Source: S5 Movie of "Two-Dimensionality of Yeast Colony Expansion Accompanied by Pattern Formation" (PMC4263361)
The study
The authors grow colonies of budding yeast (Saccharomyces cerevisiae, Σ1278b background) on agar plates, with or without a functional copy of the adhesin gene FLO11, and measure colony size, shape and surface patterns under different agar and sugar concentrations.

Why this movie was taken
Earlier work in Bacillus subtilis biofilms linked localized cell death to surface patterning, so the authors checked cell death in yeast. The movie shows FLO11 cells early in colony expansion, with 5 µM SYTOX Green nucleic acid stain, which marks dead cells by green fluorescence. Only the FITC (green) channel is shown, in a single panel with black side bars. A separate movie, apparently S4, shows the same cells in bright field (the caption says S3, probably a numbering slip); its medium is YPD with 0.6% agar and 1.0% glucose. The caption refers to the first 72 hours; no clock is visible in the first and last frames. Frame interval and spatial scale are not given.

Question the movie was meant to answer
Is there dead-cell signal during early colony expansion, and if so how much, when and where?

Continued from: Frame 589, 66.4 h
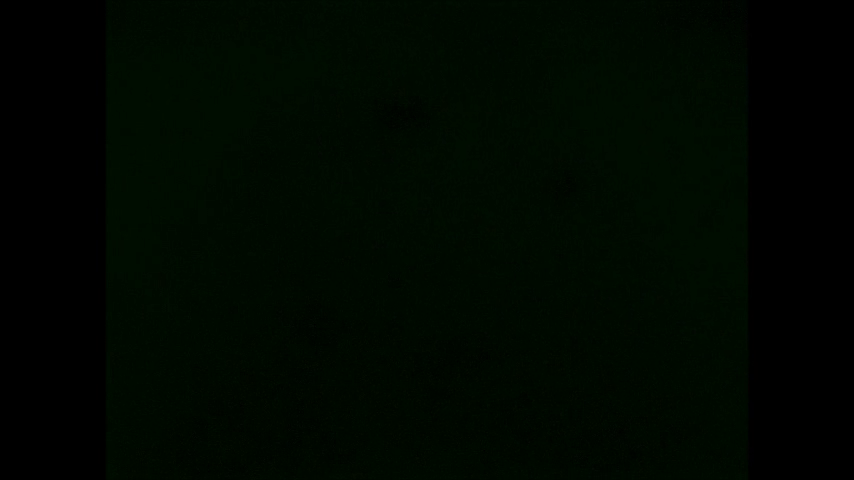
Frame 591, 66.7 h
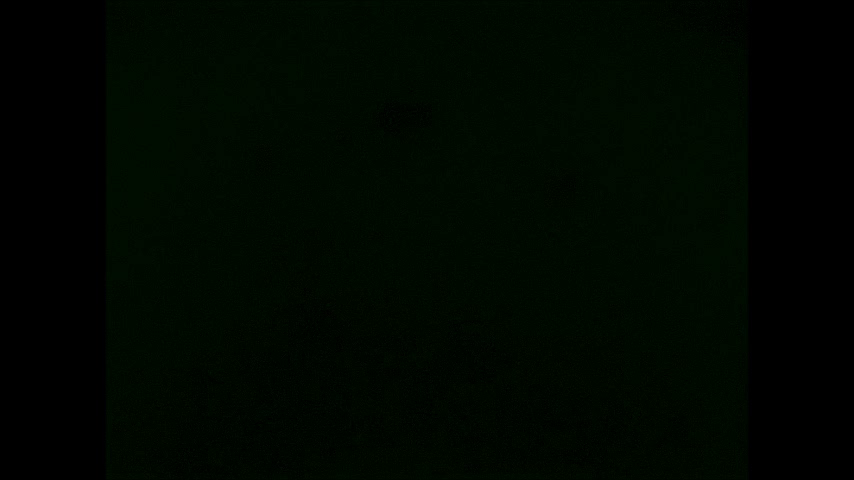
The colony still shows no dying cells, and it probably did not change suddenly in these roughly 20 minutes. The glow falls everywhere by about one brightness step, at the flanks and in the deepest part of the older interior alike, so the flanks look less set apart although they remain the brightest part. Failing membranes would raise the SYTOX signal, and yeast this late in a crowded colony could hardly divide or thicken enough in this time to dim it so widely. Most of the picture is redrawn at once and the smudge near the original margin turns blocky in outline, so video compression probably sets the timing and shape of the step.

The size of the step fits the slow decline already under way over the preceding hours, shown late rather than as a new event. The smudge and right dim spot keep their sites, and no SYTOX-bright points or clusters appear, though rare buried deaths could be missed.

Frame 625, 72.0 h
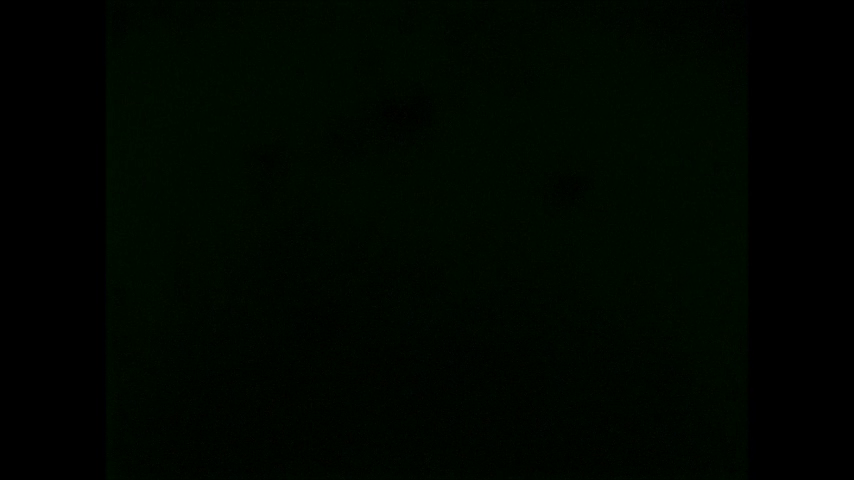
The colony reaches 72 h with no detectable cell death, while its diffuse glow keeps falling slowly. The decline runs through the whole five hours: the dim older interior loses about a third of its remaining glow and extends toward the margin, while the flanks lose about a sixth and so stay clearly brighter. This progression makes a real loss of signal likely. Spreading membrane failure would raise SYTOX signal, so bleaching, dye depletion or a thickening colony remain better candidates.

As the glow falls, the compact spots near the original margin and to its right sharpen, a small one on the left becomes clear from about 69 h, and the last dark corner darkens. All three spots lie at their early sites, and those near the margin and to its right are about as deep as they were early on at equal brightness, so they are probably fixed features of agar or optics, or patches of dimmer cells, and not gaps. The broad left area, a gap in early bright field, stays level with its surroundings, so the infilling reading survives there.

No SYTOX-bright points or clusters appear, so the movie gives no evidence of a *B. subtilis*-like death pattern. Without a visible stained cell as a control, rare or buried deaths cannot be excluded.

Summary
Budding yeast expand a colony by dividing on the agar and pushing neighbours outward. Flo11, a wall adhesin, is known from other work to make cells grow as three-dimensional microcolonies that later join [PMC7312624]; the companion bright-field movie shows such clumps merging before and around the first visible glow. SYTOX Green enters only cells whose membranes have failed, so living cells are nearly dark here.

At 0 h the field held only a faint, patchy haze, stronger where the bright-field layer was thicker. It more than doubled in two hours and kept rising to about 17 h, then levelled off. Its limit moved outward until by about 35 h it filled almost the whole view; bright field confirms that the colony was spreading early on. From about 41 h the glow weakened in the older interior, and from about 50 h everywhere. By 72 h the interior had lost well over half its peak, the flanks about a third. One broad dim area, a gap in bright field, filled in by about 17 h and stayed filled. Three compact dim spots faded and returned at the same sites, so they are not evidence of infilling. No bright dead cells or clusters appeared; a faint patch at 34.7 h was video compression.

The times assume that the labelled stretch lasts 72 h. The file begins with a long dark stretch before it; if the whole file spans the 72 h, 0 h here is about 19 h and all intervals are about a quarter shorter.

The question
I saw no convincing dead-cell signal at any time or place, so there is no death pattern to locate. The movie answers the question partly. It argues against strongly stained, clustered death, as in *B. subtilis*, at any stage: no frame contains a bright point or cluster above its noise, during spreading or afterward. The glow is diffuse, follows cell mass early and falls late, whereas accumulating dead cells should raise it. However, no stained cell is visible as a positive control, the signal lies near the display's lowest brightness steps, a point would need to be roughly half as bright as the haze to stand out, and scattered or buried dead cells could contribute to the haze unseen. In other yeast colony biofilms, Phloxine B marked death in the centre and in a ring behind the edge, but after 5 days or more [PMC12271256], so absence within three days does not exclude later death.

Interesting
1. The diffuse glow rises, plateaus, then falls. It could track yeast flavin autofluorescence, with the fall reflecting low oxygen in a crowded colony, or simply dye uptake and bleaching. I am confident of the trend, not of its cause. Imaging without dye, and with fewer exposures, would separate these.

2. The late dimming starts in the older interior, while the flanks keep more of their glow to the end. This could mark a metabolic difference between starved interior and better-fed outer cells, but thickness, focus or uneven illumination could mimic it. My confidence is low. Oxygen or glucose reporters plus confocal sections would test it.

3. The edge advances modestly compared with the many doublings possible on glucose, while bright field shows the interior becoming nearly opaque. Many daughters probably stack, and interior cells may slow down, with Flo11 adhesion perhaps limiting spread. My confidence is moderate for thickening and low for Flo11. Measuring edge speed and thickness in FLO11 and flo11 colonies, with a division reporter, would test it.

